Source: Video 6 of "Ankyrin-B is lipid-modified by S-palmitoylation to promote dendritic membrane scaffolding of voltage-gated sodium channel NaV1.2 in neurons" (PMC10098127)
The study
The authors ask whether ankyrin-B carries a lipid modification, S-palmitoylation, and whether this matters for where the protein goes and what it does in neurons, including cargo transport in axons.

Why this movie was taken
Cultured hippocampal neurons from floxed Ank2 mice, 4 days in vitro, were transfected with Cre-2A-BFP to remove their own ankyrin-B, Syt1-tdTomato (not displayed here), and AAAAA-ankyrin-B-GFP, a 220-kDa form with five cysteines in the ankyrin repeat domain changed to alanine to prevent palmitoylation. Top: GFP signal (green) along an axon, imaged live in mid-axon. Bottom: the same view in greyscale with KymoToolBox tracking marks: red retrograde, green anterograde, blue stationary. Live confocal imaging (fast Airyscan) at 5 frames/s; printed clock 0.0 to 29.8 s. No scale bar; the cell body side is not marked.

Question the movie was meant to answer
Do particles of this mutant ankyrin-B move along the axon, and if so in which direction, how fast and how far?

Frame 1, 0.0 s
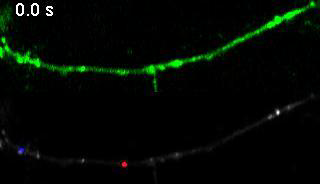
This is a stretch of hippocampal axon, a thin tube whose parallel microtubules serve as tracks: kinesins generally haul cargo outward and dynein, with dynactin, hauls it back to the cell body. Ankyrin-B is an adaptor in this system. In other work, the 220-kDa form binds both PI3P-containing organelle membranes and dynactin, coupling vesicles to the motor machinery, and it also binds spectrin. The neuron was transfected with Cre to remove its own ankyrin-B, so the GFP reports a replacement that cannot be palmitoylated at five repeat-domain cysteines. The test is whether ankyrin-B needs those lipid anchors to ride moving cargo; its known membrane and dynactin contacts lie largely outside that domain, so it might not.

At the start, the mutant has entered the axon and fills the shaft continuously, extending into a thin side process, probably a filopodium or young branch. This diffuse pool is probably cytosolic or skeleton-bound protein. Brighter puncta stand out from it, probably ankyrin-B on organelles, while broader bright swellings may simply hold more axoplasm. The tracking marks class one punctum in the mid-shaft as retrograde and one in a cluster near one end as stationary, but a single frame cannot yet show either behaviour.

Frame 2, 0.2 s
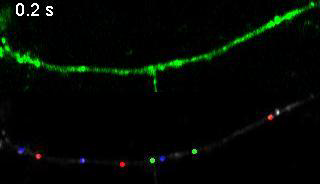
In 0.2 s the axon itself has barely changed: mutant ankyrin-B still fills the shaft and the side process, with brightness differences no larger than frame-to-frame flicker. That is expected, since fast motors in other neurons carry cargo at roughly 1 µm/s, which would be only about 0.2 µm here, close to the resolution limit.

The tracking now picks out eight particles: three retrograde, two anterograde and three stationary. Only the mid-shaft retrograde mark has visibly shifted, slightly away from the side process toward the end with the stationary cluster. If that step is real, the cell body probably lies beyond that end, but the GFP shows no clear matching displacement. An anterograde particle and a stationary one sit close together near the base of the side process, so neighbouring ankyrin-B particles may be differently engaged with motors, some probably tethered or paused. Longer tracks must confirm that this palmitoylation-deficient form travels both ways.

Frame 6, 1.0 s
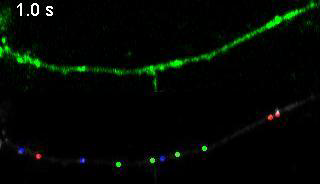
Mutant ankyrin-B now moves along this axon. One anterograde particle beyond the side process advances steadily, by about two shaft widths in 0.8 s, away from the end with the stationary cluster. In any one frame its GFP is hard to pick out, but followed frame to frame a faint bright spot travels with the track, so the protein itself is on this cargo. Syt1-tdTomato filmed in the same axon (companion Movie 4) shows the same moving spot more clearly, so the cargo is probably a synaptic vesicle precursor, although bleed between the two channels cannot be excluded. That smooth run suits a kinesin-driven organelle, and its direction supports placing the cell body beyond the cluster.

A second, untracked GFP spot moves forward over about two shaft widths and reaches the punctum between the cluster and the side process by about 0.6 s. That punctum may therefore hold more than one organelle.

The mid-shaft particle moves the opposite way at roughly half the leader's pace until about 0.8 s, then stalls and is reclassified as anterograde. This could be a reversal, but it has made no forward progress yet, and a second particle's track could be taking over. The other marks stay in place, including two newly picked up on bright swellings, so particles classed as directional are probably pausing.

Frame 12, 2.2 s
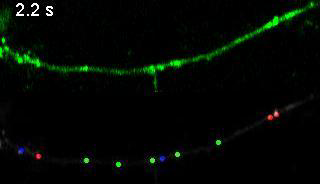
A second particle of the palmitoylation-deficient ankyrin-B starts to move. The punctum between the stationary cluster and the side process sat still until about 1.4 s, was reclassified from stationary to anterograde, and then crept forward by roughly half a shaft width. Its bright GFP spot shifts the same way. This fits a paused organelle whose kinesins have re-engaged, perhaps after a tether was released. A local shift of protein within the shaft remains possible over so short a distance.

The leading anterograde particle keeps up a steady run, another two to three shaft widths and about three times faster. A faint GFP spot keeps pace with its track throughout, as does Syt1 in the companion movie, so ankyrin-B without these cysteines is riding a moving organelle that probably carries Syt1. The mid-shaft particle has not advanced, so its suggested reversal gains no support and a pause is likelier. The retrograde-classed particles show no clear run, only a marginal shift in one of the distal pair.

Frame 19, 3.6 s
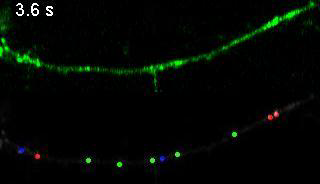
The leading particle of palmitoylation-deficient ankyrin-B is still on one long anterograde run, covering about three more shaft widths in 1.4 s without pausing or reversing. Its GFP spot travels with the track without a break, and Syt1 marks the same path in the companion movie, so local flicker is no longer a good explanation. Such persistence argues against diffusion and fits an organelle hauled by a team of kinesins along a microtubule.

The punctum between the stationary cluster and the side process creeps forward by only about a third of a shaft width, roughly eight times slower than the leader. By 3.4 s its GFP has resolved into two spots: a brighter one that creeps with the track, and a weaker one left about one shaft width behind, at the original site. The punctum was probably two organelles side by side, of which only one is being pulled forward while the other stays anchored.

The mid-shaft particle makes a marginal anterograde step, and the retrograde-classed one beside the cluster a similarly marginal retrograde one. The other particles stay put, so sustained transport is so far shown only anterogradely.

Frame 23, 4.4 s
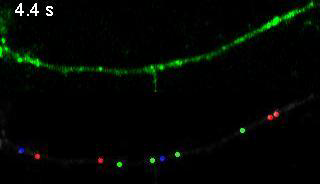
The creeping organelle from the punctum between the stationary cluster and the side process breaks free and becomes a fast anterograde cargo. From about 3.8 s it moves forward by roughly two shaft widths in 0.6 s, about tenfold faster than before and now faster than the leading particle. A compact GFP spot travels with the track at every step, so this is the clearest evidence yet that ankyrin-B without these five cysteines can ride moving cargo, and it rules out a mere local shift within the shaft. The weaker GFP spot stays behind at the original site, so a resident organelle remains anchored there. The abrupt start suggests that a tether gave way or more kinesins engaged.

At 4.4 s its track is reclassified as retrograde, but every step so far has been forward. The label may mark the start of a reversal, which later frames must show.

The leader continues anterogradely by between one and two shaft widths, its fainter GFP spot still moving with it. The other particles stay in place, including all those already classed as retrograde.

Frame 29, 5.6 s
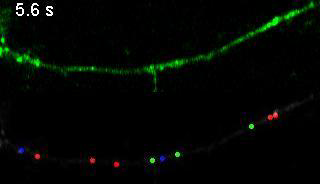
The punctum between the stationary cluster and the side process reverses, so ankyrin-B without these five cysteines now rides retrogradely as well. After its fast forward run it turns at about 4.4 s, barely moves until 4.8 s, then speeds up, covering roughly one and a half shaft widths back toward the cluster by 5.6 s. A compact GFP spot follows the track, which supports the retrograde reclassification and gives the first retrograde run backed by the protein signal. One organelle probably carries both motor types, with dynein-dynactin gaining over kinesin. That would fit ankyrin-B's known dynactin binding, but the motors are not visible here.

The mid-shaft particle, reclassified as retrograde at 5.0 s, slips back about half a shaft width. No distinct GFP spot accompanies it, so this is weaker evidence. The leader continues anterogradely by between one and two shaft widths, so motors drive traffic both ways along this axon at once. The remaining particles essentially stay put.

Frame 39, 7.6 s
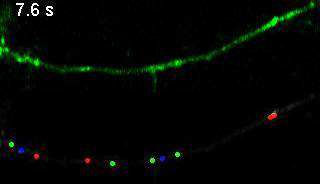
The leading anterograde cargo ends its open stretch by running into the distal swelling, where the two retrograde-classed particles sit. It covers about three shaft widths, slowing between 6.0 and 6.6 s, as expected if its kinesins lose pull. Its GFP spot can be followed up to the edge of the swelling, where it merges with the bright signal. By 7.2 s its mark overlaps the other two, so whether it stops there or passes through is unresolved.

The particle that reversed travels only about half a shaft width farther back and stalls by 6.0 s. It does not reach its old site: its GFP spot parks about one shaft width short of the resident spot, and the two are seen side by side until about 7.6 s. Its label flips to anterograde and back to retrograde, but the later steps are marginal, so a pause is likelier than repeated reversals. The mid-shaft particle similarly slips back until about 6.6 s, then halts. Dynein is probably producing short runs here, while a stalled cargo could reflect balanced motors or tethering.

A new particle is marked anterograde beyond the stationary cluster, with no clear run yet shown. The others essentially hold their places.

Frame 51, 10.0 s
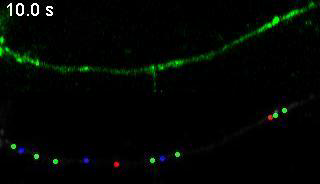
Anterograde traffic of the palmitoylation-deficient ankyrin-B now enters from the end presumed nearer the cell body. The particle first marked there at 7.6 s runs eight to nine shaft widths in 2.4 s, passing the stationary particle by 8.4 s and its neighbour by about 9.2 s without a visible stop. Those parked particles, probably tethered organelles, therefore do not block the track, perhaps because the cargo uses another microtubule or its motor team bypasses them. Its GFP is masked by the bright cluster, but Syt1 in the companion movie follows the same run. A second particle, picked up at 9.2 s, follows with a shorter forward run.

The particle that reversed completes its return. By about 8.0 s its GFP spot has closed on the resident one, the two merge into a single punctum, and its mark is later classed as stationary. A shared anchoring site for two organelles would explain this, though light microscopy cannot show contact.

The leader's mark reappears beyond the distal swelling and creeps forward, but neither GFP nor Syt1 shows a spot moving with it. The cargo may instead have stopped in the swelling, with its mark passed to something else. The mid-shaft particle drifts forward about one shaft width after 8.8 s; its new retrograde label has no backward step behind it yet.

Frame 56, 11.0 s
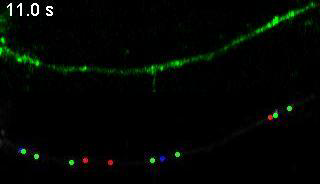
Mutant ankyrin-B now moves in opposite directions within the same stretch of axon. The anterograde cargo beyond the stationary cluster keeps its pace, about three shaft widths in 1.0 s without a pause, and a faint GFP spot moves along with its track, brightest near 10.4 to 10.6 s. This persistence fits continued kinesin hauling. The second anterograde particle follows more slowly, also with a faint moving GFP spot, and reaches the parked one in the cluster by 10.8 s, too recently to show whether it passes.

The mid-shaft particle moves back about one shaft width in small, successive steps, so its retrograde label now has motion behind it. Having drifted forward earlier, it has probably reversed, with dynein gaining over kinesin; faint GFP shifts back with it, and Syt1 in the companion movie does so more clearly. From about the same place a faint untracked signal in both channels runs forward, so two organelles may have been moving together there and then parted.

Between these opposing cargoes, the particle that reversed earlier is reclassified as retrograde at 10.8 s with only a marginal shift, so it remains effectively parked. The leader's mark advances another shaft width beyond the distal swelling, still without a matching moving spot. The others hold their places.

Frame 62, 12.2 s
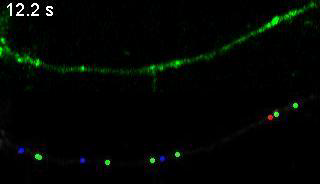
Two opposing particles of mutant ankyrin-B meet between the stationary cluster and the side process. The fast anterograde cargo covers nearly two shaft widths by 11.6 s, while the earlier reversed particle, until now effectively parked, moves back about half a shaft width with its GFP spot. From 11.8 s a single stationary mark holds their meeting point. No moving spot emerges on the far side, and in the companion movie the Syt1 signal at this punctum rises by about half and stays up, so the cargo probably stopped there and added its load, perhaps at a shared docking site. Overlap without docking would look the same.

The following anterograde particle clears the parked one in the cluster and reaches the next, a run of about three shaft widths. Its mark ends in a sudden jump, but GFP on either side of the jump lies on one continuous path, and Syt1 agrees, so it is probably the same cargo throughout.

The mid-shaft particle slips back another half width with a faint GFP patch, then stalls; its new anterograde label has only a marginal step behind it. The leader's mark advances slowly by another shaft width, and the others hold their places.

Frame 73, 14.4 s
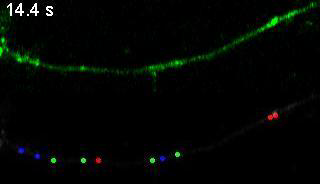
The mid-shaft particle of mutant ankyrin-B resumes its retrograde trip, so its brief anterograde label looks like a pause rather than a second reversal. It hardly moves until about 12.6 s, then slips back steadily by about two shaft widths. A faint GFP patch shifts back with it, and Syt1 in the companion movie follows the same path. These repeated stalls and restarts in one direction fit dynein engaging intermittently on the same cargo.

The following anterograde particle pulls clear of the parked one in the cluster, creeping about one shaft width until 14.0 s and then speeding up. A distinct GFP spot now moves with it in the dim shaft beyond the cluster, accompanied by Syt1, so the pass is real and the protein rides this cargo. Slow movement followed by release suggests drag from crowding or tethers, probably overcome as more kinesins engage.

Between these converging cargoes, the compact GFP spot at the meeting point stays put; its new anterograde label has only a marginal step behind it. The leader's track ends after 12.6 s while still within the visible axon, so its fate is unknown. The others hold their places.

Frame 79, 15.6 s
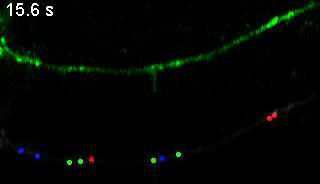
Three particles of the palmitoylation-deficient ankyrin-B now converge between the stationary cluster and the side process, because kinesin- and dynein-type transport run toward each other. The following anterograde particle has fully escaped its slow phase: it covers about three shaft widths in 1.2 s, gaining speed slightly after 15.0 s, which strengthens the reading of released drag. Its GFP spot stays with the track the whole way, and Syt1 moves with it.

The mid-shaft particle continues retrogradely without a stall for more than one shaft width, so its dynein-driven movement is becoming more sustained, at roughly half the anterograde particle's speed. Its GFP is now too faint to separate from the shaft.

The compact punctum between them makes a brief forward shift, slips back about one shaft width by 15.2 s and stops. Its GFP moves back less than the track, so a tethered organelle tugged by opposing motors is possible, though tracking jitter may contribute. It has not joined either stream. The other particles hold their places.

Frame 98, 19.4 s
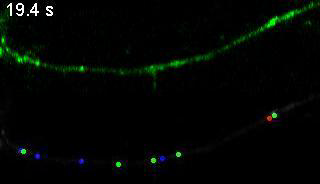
The following anterograde particle of mutant ankyrin-B passes straight through the crowded convergence point. It reaches the compact punctum at about 16.2 s, separates beyond it by 16.8 to 17.6 s, and continues toward the side process, covering about nine shaft widths in 3.8 s. The GFP and Syt1 at the punctum brighten while it is there and fall again once it has left, and its GFP spot continues on the far side at nearly the same pace. A pass therefore fits much better than an identity swap, and the protein itself rides this cargo, probably kinesin-driven.

The punctum's GFP stays put throughout and its mark is now stationary, consistent with tethering. The retrograde mid-shaft particle slips back about half a width by 16.2 s, then its track ends beside the punctum by 16.8 s; docking, overlap or loss of tracking are all possible.

Another anterograde particle enters near the presumed cell-body end at 17.8 s, advances about three to four shaft widths and overlaps the first parked particle. One distal particle becomes labelled anterograde, but shifts only marginally.

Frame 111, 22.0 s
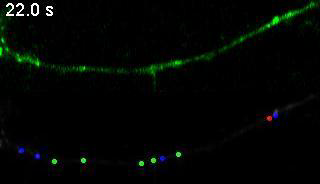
The axon keeps moving mutant ankyrin-B forward past its parked particles. The newest anterograde particle separates from the first parked one in the cluster by 19.8 s and passes the second between 20.2 and 20.8 s, while both stay in place. It covers six to seven shaft widths in all, fastest as it passes the second, then slows severalfold in the open shaft by 22.0 s. Slowing away from the parked particles suggests that its motors, probably kinesins, are partly disengaging or meeting a local tether, rather than being blocked by those organelles. Its GFP shows no moving spot above the shaft.

The leading anterograde particle covers four to five shaft widths at a fairly steady pace, slightly slower than before, and nears the particle at the base of the side process. Its GFP becomes very faint after about 19.8 s, but Syt1 in the companion movie makes the same run clearly, so the cargo is real even where ankyrin-B is hard to see on it.

The compact punctum between them shifts only marginally despite changing labels, consistent with continued tethering. The distal pair also stays put, and no retrograde run appears.

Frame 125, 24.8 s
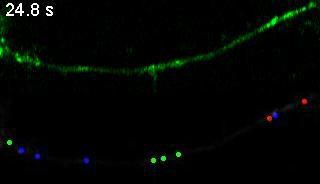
The axon sends a cargo of mutant ankyrin-B back from its far end. A GFP spot enters beyond the distal swelling at about 23 s and moves steadily toward it, roughly three shaft widths by 24.8 s; tracking picks it up as retrograde only from 24.2 s. A bright Syt1 spot makes the same run in the companion movie. The steady inward movement fits dynein-dynactin hauling of an organelle that carries both proteins.

Another anterograde cargo reaches the base of the side process and does not turn into the branch. The leading particle reaches the parked one there by about 23.4 s, overlaps it, then separates beyond it and meets the neighbouring stationary mark at 24.8 s. It covers three to four shaft widths at a slower pace, probably a kinesin run under added drag. Bright GFP at the branch base hides any separate spot, but Syt1 lingers there in steps before moving on.

The following particle recovers from its slowdown, advancing about three shaft widths by 23.4 s, which favours temporary motor disengagement or tethering over a lasting arrest. Its track ends before it reaches the compact punctum; docking or loss of tracking could explain this. The punctum makes a marginal forward shift and stays parked. A new particle is marked anterograde near the presumed cell-body end, without a run yet.

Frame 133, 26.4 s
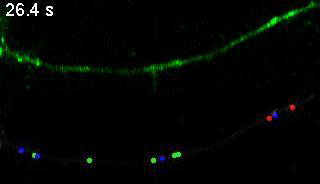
The axon now runs both directions at once. The particle beyond the distal swelling extends its retrograde run by about two shaft widths in 1.6 s without a pause, gaining slightly in speed late on. Its GFP spot moves inward with the track frame by frame until it merges with a bright patch of shaft, and Syt1 does the same in the companion movie. This is a sustained retrograde run backed by the mutant protein itself, and it fits dynein-dynactin hauling.

The newest anterograde particle covers four to five shaft widths, overlaps the first parked one around 25.4 to 25.6 s, separates beyond it and reaches the second by 26.4 s. Repeated passes suggest these tethered organelles rarely obstruct kinesin traffic. The cargo at the side process likewise clears the stationary neighbour and moves about two shaft widths to the next parked particle. Bright GFP hides it there, and Syt1 suggests that by 26.4 s it is already level with that particle or just past it, so the track may be lagging.

The compact punctum, reclassified as anterograde at 25.6 s, edges forward about half a width, too little to call a release. The others stay put.

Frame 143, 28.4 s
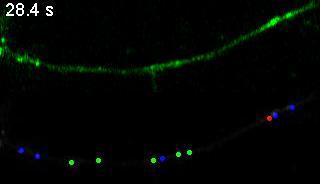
The compact punctum finally loosens, so the small forward edging seen before was probably the start of a release. It creeps anterogradely at every step and moves further at the end, covering more than one shaft width by 28.4 s. A compact GFP spot lies near its new position while its former site is dimmer. Syt1 in the companion movie resolves two spots here around 27 s, one trailing the other, and both move forward, which suggests that the paired organelles are leaving the site together. The slow start fits kinesins pulling against a weakening tether.

Behind it, the newest anterograde particle clears the second parked one by 26.8 s, slows until 27.8 s, then its mark jumps nearly two shaft widths in 0.2 s. Released drag is possible, but so is a track switching spots, as no distinct GFP spot covers the jump.

Beyond the side process, the track overlaps the parked particle around 27.0 to 27.4 s and then jumps ahead. Syt1 shows a cargo already well past that particle by 27.0 s and still running, so the pass is real but probably earlier than the track shows, and a second cargo could be mixed in.

The distal retrograde particle has stalled and is reclassified as stationary. The others hold their places.

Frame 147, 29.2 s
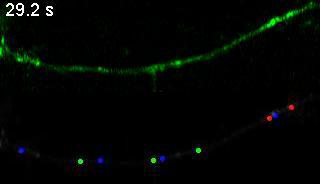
The compact punctum of palmitoylation-deficient ankyrin-B catches again: it takes one last forward step of about a third of a shaft width by 28.6 s, then stays still and is reclassified as stationary, with a compact GFP spot at the same place. The release suggested earlier therefore now looks more like a slip between holding points, probably kinesins stretching or briefly breaking a tether that then re-forms.

The anterograde particle behind it advances steadily by one to two shaft widths, and by 29.0 s a distinct GFP spot sits at its track, so the mutant protein is on this cargo even though an identity switch at the earlier jump remains possible. Beyond the side process, the leading track covers a similar distance but slows at nearly every step, as if its motors are losing pull. A GFP brightening moves with it, but in the companion movie the main Syt1 cargo is already about two shaft widths farther on, so these may be two different organelles.

Two parked particles, one in the cluster and one beyond the side process, lose their marks at 29.2 s, but their GFP spots remain, so the tracks ended rather than the organelles leaving. The distal particle's renewed retrograde label has only a marginal shift behind it.

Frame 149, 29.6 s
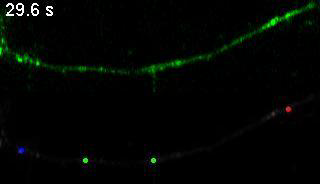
The axon is still moving mutant ankyrin-B in both directions as the recording nears its end. The anterograde particle between the cluster and the compact punctum advances by about one shaft width at an even pace, and its distinct GFP spot moves forward with it, extending the run that followed its earlier jump and fitting continued kinesin hauling.

Just ahead of the compact punctum, a faint untracked GFP spot moves forward, and Syt1 in the companion movie shows it more clearly. A small organelle has probably left the punctum's new stopping place while the punctum itself stays put.

The distal particle slips back in two successive steps, together over half a shaft width, so its renewed retrograde label now has some motion behind it. Its earlier stall was therefore probably a pause, with dynein re-engaging, although the run is short and the GFP gives no clear separate spot.

The leading track makes one small forward step before it ends. Marks also disappear from the punctum, the swelling and the branch base, but GFP remains bright at these sites, so tracking has stopped rather than the parked organelles leaving.

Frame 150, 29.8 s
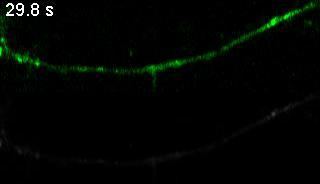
The axon shows no clear new transport in this last 0.2 s: mutant ankyrin-B still fills the shaft and the side process, and its bright sites, including the compact punctum, change little more than flicker. All remaining tracking marks vanish while the GFP stays, which confirms that tracks are ending with the recording and not that organelles are leaving.

Over the whole movie, ankyrin-B lacking these five cysteines still enters the axon and moves both ways. The best evidence is the mobile organelle of the compact punctum, whose GFP moved forward and then back, but fainter GFP spots also accompany the long anterograde runs and the inward run from the distal end. Syt1 in the same axon follows the same paths, so the mutant probably rides Syt1 cargo. Palmitoylation at these sites is therefore probably not essential for riding motor-driven cargo, perhaps because other membrane and dynactin contacts suffice: in other work these lie in the spectrin-binding region, outside the ankyrin repeats (PMC5089861). The cell-body side is inferred, bleed between channels is untested, and one axon cannot show whether speed, run length or frequency matches wild type.

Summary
Axonal microtubules guide kinesins outward and dynein-dynactin back toward the cell body. In other work, ankyrin-B links PI3P-containing membranes to dynactin (PMC5089861). Here, ankyrin-B lacking five cysteines fills the axon shaft throughout, with brighter puncta probably marking organelles. One cargo runs anterogradely from the start until it reaches the distal swelling at about 6.5 to 7 s, where it probably stops. A punctum before the side process splits by 3.4 s: one organelle stays, the other bursts forward from 3.8 s, turns at about 4.5 s, runs back until 6.0 s and rejoins the resident by 8.0 s. From 7.6 to 11.6 s a second anterograde cargo crosses the proximal cluster and probably stops at that punctum. A third enters at about 9 s, passes the punctum at 16.2 to 17.6 s and passes the side process by 24.8 s. Retrograde traffic is sparser: a mid-shaft particle slips back in stages from 10 to 16 s, and a distal cargo runs inward from about 23 to 26.4 s. Many particles stay parked, probably tethered. The punctum creeps forward again by 28.4 s, then stops. At 29.8 s the tracks have ended, but the protein remains in the axon.

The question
Largely answered for this axon: yes, in both directions. The clearest anterograde runs cover about 13 to 30 shaft widths at roughly two to four widths per second; retrograde runs cover about two to six widths at roughly one to two widths per second. Real distances are unavailable without a scale bar. The punctum's GFP visibly moves forward and back (0.0, 4.4 and 12.2 s). Fainter GFP spots, clear only when followed over many frames, accompany the first and third anterograde cargoes and the distal retrograde one; some shorter runs rest on tracking. Syt1-tdTomato in the same axon (companion Movie 4) follows the same paths, so the mutant probably rides Syt1 cargo, though bleed between channels is untested. The wild-type movie also shows marks running both ways. Palmitoylation at these sites is probably not essential for movement, but one axon cannot show whether it tunes speed, distance or frequency.

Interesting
1. The mobile organelle leaves a resident GFP spot behind (3.4 to 7.6 s) and comes back to it; the punctum's final stop at 29.8 s lies at its earlier turning point. The axon may have reusable anchoring sites, perhaps actin-spectrin patches or stationary organelles. I am fairly sure of the return to the resident, less of the second site. Longer imaging with actin, spectrin and mitochondrial markers, plus actin disruption, would test this.

2. Moving cargoes pass parked particles (8.4 to 9.2 s, 16.2 to 17.6 s, 20.2 to 20.8 s), yet one seems to stop at the punctum (11.8 s). This suggests separate microtubules or bypassing by motor teams, with occasional docking. I am fairly sure of the pass at 16.2 to 17.6 s, where the GFP and Syt1 brighten and then fall, and less of the others. Photoactivating single cargoes, or two-colour imaging with labelled microtubules, would settle it.

3. Three particles stay near the base of the side process (4.4, 12.2 and 24.8 s), and a cargo slows there and passes without entering. The base may retain organelles, perhaps for local supply or branch growth. The retention is fairly clear, its function a guess. Imaging many branch points with organelle and microtubule markers, over hours, would test whether retention predicts branch growth.

